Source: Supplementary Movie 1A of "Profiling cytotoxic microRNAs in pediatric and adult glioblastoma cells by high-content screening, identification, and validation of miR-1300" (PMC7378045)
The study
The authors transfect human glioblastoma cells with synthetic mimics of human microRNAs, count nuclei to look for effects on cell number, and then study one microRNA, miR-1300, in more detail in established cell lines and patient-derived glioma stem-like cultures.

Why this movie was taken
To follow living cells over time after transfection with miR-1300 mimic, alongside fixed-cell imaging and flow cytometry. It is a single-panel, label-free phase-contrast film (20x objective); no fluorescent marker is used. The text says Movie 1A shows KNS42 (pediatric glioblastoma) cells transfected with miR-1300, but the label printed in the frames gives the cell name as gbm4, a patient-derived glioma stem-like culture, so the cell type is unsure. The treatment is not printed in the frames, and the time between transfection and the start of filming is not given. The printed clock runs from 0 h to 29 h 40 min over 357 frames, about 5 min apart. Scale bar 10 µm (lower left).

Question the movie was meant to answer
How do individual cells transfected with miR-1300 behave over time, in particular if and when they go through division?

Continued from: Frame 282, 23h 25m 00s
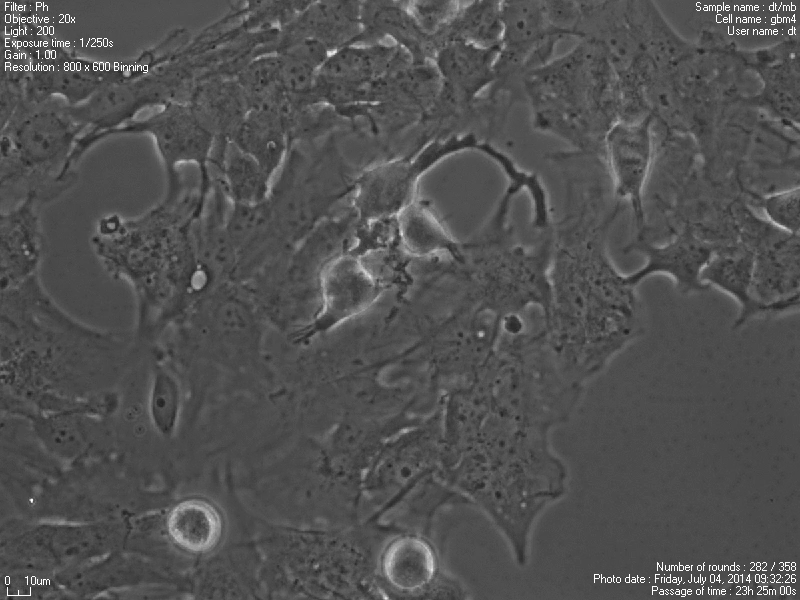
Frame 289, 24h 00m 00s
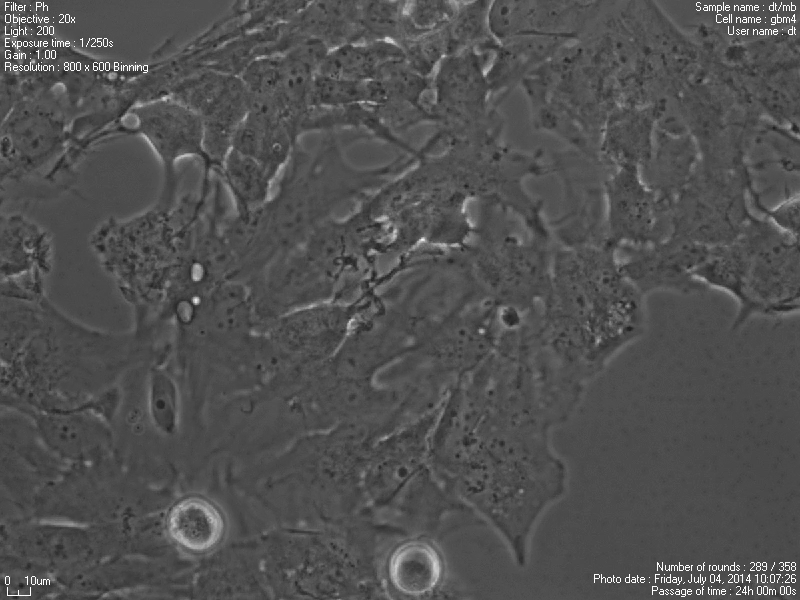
The three-way division now gives way to respreading, as the daughters flatten and regain substrate adhesion in about 25 minutes. The upper daughter uses the old tether as a track: its cytoplasm broadens along the arc from 23h30, turning a thin process into a wide lamella by 23h50, probably through Rac-driven actin assembly along surviving adhesions. The right daughter spreads into the shrinking bare space beneath it.

Between the bodies, dark beaded, branched membrane spreads out until about 23h40, then thins into strands. It is probably stretched bridge and retraction membrane, though a poorly closed bridge could look similar. The lower daughter still appears separate across these strands, but the upper and right daughters now share a boundary I cannot resolve, so two of the three may have fused or merely overlap.

Above the right-hand gap, the narrowed cell completes a bipolar anaphase. Its two chromosome bars move apart by 23h35, a furrow forms at 23h40, and two bodies joined by a narrow neck respread by 24h00; abscission is not visible.

The bottom pair stay round and unfurrowed for six hours or more.

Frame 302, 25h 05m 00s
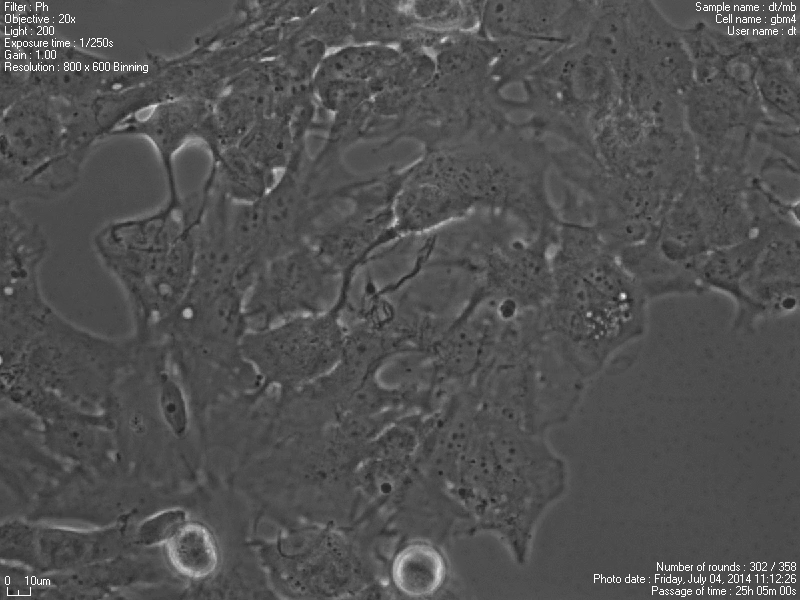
The central cell's three-way division now settles into interphase spreading, but the products may still be joined. The tangled membrane between them clears by 24h45, leaving smoother strands: one runs continuously from the upper body toward cytoplasm at lower left, while another ends near a dark knob and curled loop. These could be unsevered cytokinetic bridges drawn taut, or trailing processes and retraction remnants; phase contrast cannot show a midbody or cytoplasmic continuity. Two granular territories, with a clear border between them, now lie at the lower left, although one may be an underlying neighbour. Three separate daughters therefore remain unproven.

Right of the left-hand gap, another cell divides in two without fully rounding. It contracts from 24h05, a dark band crosses it at 24h10 to 24h25, and two bodies meet at a waist by 24h35, flattening by 24h45. The pointed cell beneath it keeps its nucleus, so that one is only drawn in.

The bottom pair are still unfurrowed after seven hours or more. The left one, oval at times before, is oval at 25h05 with a thicker neighbour against it, so compression is as likely as early anaphase. Near the top of the patch, another cell develops a bright border by 25h05, perhaps beginning to retract.

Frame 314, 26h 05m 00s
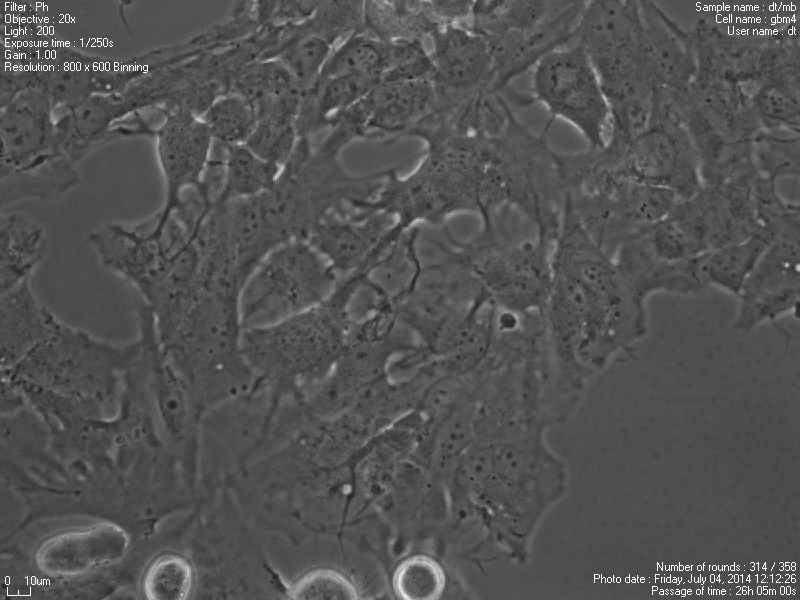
Another large cell probably enters mitosis, so mitotic entry continues late in the film. It lies flat between the bottom pair at 25h05; its edges lift by 25h15, it contracts and blebs at 25h25, and by 25h45 it is a thick, haloed ovoid, as expected when cortical tension overtakes adhesion. It is more than one and a half times as wide as the neighbouring right-hand sphere, so it may be polyploid. It then drifts partly out of view with no visible furrow.

At lower left, the neighbour of the pair withdraws its process and becomes a smooth oval by 25h35, perhaps also mitotic. Although it has moved away, the left member of the pair stays oval without furrowing, weakening both compression and early anaphase. The pair has now been held for about eight hours.

The central products remain spread beside persistent strands, so abscission is unproven. The bright-bordered cell near the top never rounds. An upper right cell narrows abruptly after 25h55, exposing substrate; its nucleus has lost its outline by 26h05, so early mitosis is likelier than migration.

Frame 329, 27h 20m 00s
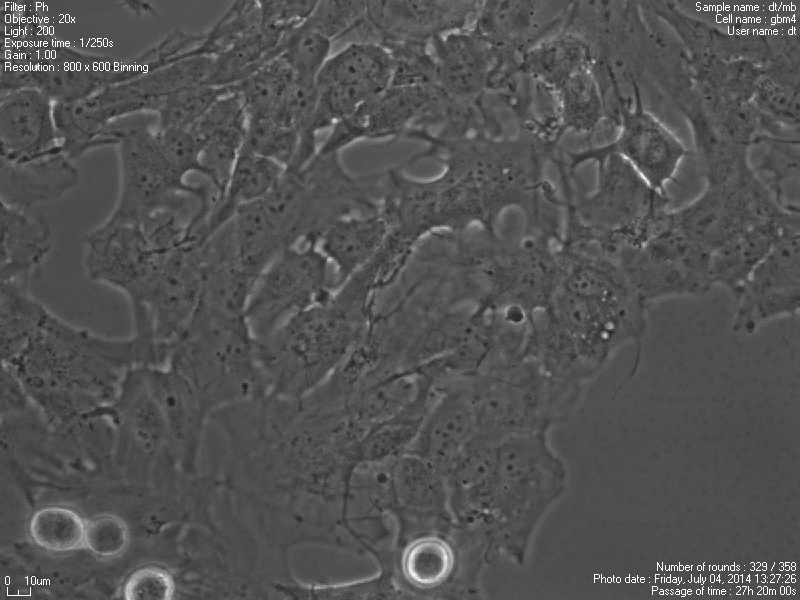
The oval cell at lower left is in mitosis but has not yet divided. A constriction deepens from 26h15 to 26h35 and sets off a smaller rounded lobe, yet a dark bar, probably the metaphase plate, stands entirely within the larger body from 26h25 to about 27h15, and none is visible in the lobe. The lobe is therefore more likely a large bleb or polar bulge, pushed out by cortical tension, than a daughter of unequal cleavage.

The narrowed upper right cell divides normally without fully rounding. Its plate is clear from 26h15 to 26h35, two bars separate at 26h40 to 26h45, and by 26h50 two bodies meet at a furrow, respreading by 27h20. Its spindle checkpoint was satisfied within the hour. Its neighbour contracts abruptly after 27h10 and is probably entering mitosis next.

The large cell between the bottom pair blebs strongly at 26h30 to 26h40 and is flattening by 27h05, as in mitotic exit, but the frame edge hides whether it furrowed. The bottom pair stay unfurrowed beyond nine hours.

At the free edge, a cell throws up dark ruffles at 26h40 and holds phase-bright vesicles from 26h45, which then shrink. These are probably macropinosomes, formed when actin-driven ruffles close around medium.

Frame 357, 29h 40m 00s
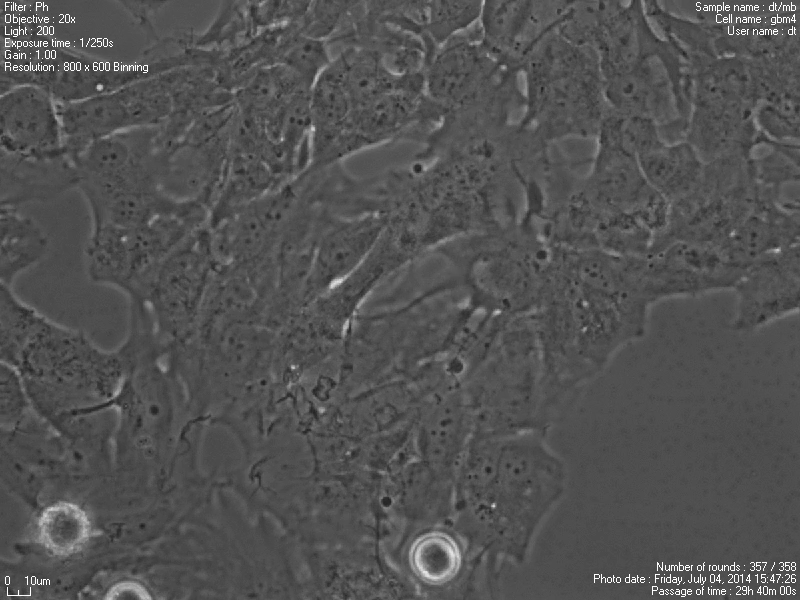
At lower left, cytokinesis probably fails once more. The cell draws its bulge back in by 28h20, which supports a bleb rather than a daughter. It then lengthens with dark masses toward its ends at 28h25, and furrows by 28h35 to 28h45 into two blebbing bodies, after about three hours in mitosis. They press together from 29h00, and by 29h30 one ragged round body holds the place of both. Furrow regression fits best; one body sliding over the other, or early apoptosis, could look similar.

The contracted upper right cell divides normally, so some treated cells still satisfy the spindle checkpoint quickly at the end of the film. It is partly rounded around a dark band, probably a metaphase plate, by 27h45, is cut in two by 27h55, and its daughters flatten by 28h50, still in contact.

The bottom pair remain round without furrows after nearly twelve hours, although the left one is cut off by the frame edge. From about 26h the right one shows a smaller dark centre inside a brighter, thicker halo, as if it stands taller or is condensing. It neither fragments nor exits visibly, so its fate is open. Without an untreated control here, I cannot assign these delays and failures to miR-1300.

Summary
Cells treated with miR-1300 mimic cycle between flat, crawling interphase and mitosis, when adhesions loosen and cortical tension draws them up, fully or only partly. The spindle checkpoint normally holds the cell until its chromosomes attach; then a RhoA-driven actomyosin ring furrows it and abscission separates the daughters. Mitosis recurs from about 1h to the end. About two dozen cells furrow in two, many after a visible plate and anaphase (for example 1h45, 2h30, 4h45, 7h05, 13h25, 15h55, 18h10, 21h40, 23h40, 26h50, 27h55). Others falter, all from 11h35 onward. A large cell with a branched chromosome array is cut into three lobes at 11h35, then becomes apparently one multinucleate mass by 12h35. Three two-way furrows seem to regress: 14h30 to 15h00, 19h05 to 20h55, and 28h40 to 29h30. A large, probably polyploid cell loses its nuclear outline near 21h30 and divides three ways at 23h15; its products respread, with separation unproven. Two spheres near the bottom stay unfurrowed from about 17h45 to 29h40, probably held before anaphase.

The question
The movie answers this partly. Individual cells enter division asynchronously throughout, and most reach anaphase and furrowing, often within about an hour of contracting and sometimes without becoming spheres (14h20, 19h40, 23h40). Outcomes then vary: apparent two-way division, probable furrow regression, three-way division or probable prolonged mitotic hold. The five divisions before 8h all look bipolar, and the abnormal ones come later, as expected if an effect builds up, but the numbers are small. So mitotic entry is not blocked, and the trouble lies later. Overlap and phase contrast hide nuclear number and abscission, so even "successful" pairs could be unsevered or binucleate. The companion film (1B) prints no treatment, and it too contains a sphere held for at least 14 hours before it blebs and collapses, so it cannot serve as a known control. Without control cells, the transfection time or a certain cell identity, these outcomes cannot be attributed to miR-1300.

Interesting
First, a probably multinucleate or polyploid cell enters mitosis and splits three ways (21h10 to 23h25), as a large cell had done at 11h35. Cells that fail cytokinesis may keep cycling and then missegregate chromosomes through extra centrosomes; in other cells, loss of p53 function raised the rate of multipolar mitosis in tetraploids (PMC3208627). I am confident of three bodies, but not of ploidy or origin. Track lineages with H2B and centrin reporters, with and without mimic.

Second, furrows form and then seem to regress (12h, 15h, 20h45, 29h). This suggests that ring anchoring or midbody stability fails, possibly because a RhoA-pathway regulator is depleted; I am moderately sure of regression and only guessing at the cause. Image membrane, anillin and active RhoA, and attempt rescue with a mimic-resistant target gene.

Third, two spheres stay round for nearly twelve hours while neighbours divide. A bar like a chromosome plate in one of them at 19h45 favours a checkpoint hold, but later death without fragmentation is possible; arrested cells elsewhere either slip out or die by competing pathways (PMC3006339). Image cyclin B and chromosomes with a viability dye, and see whether an Mps1 inhibitor releases them.

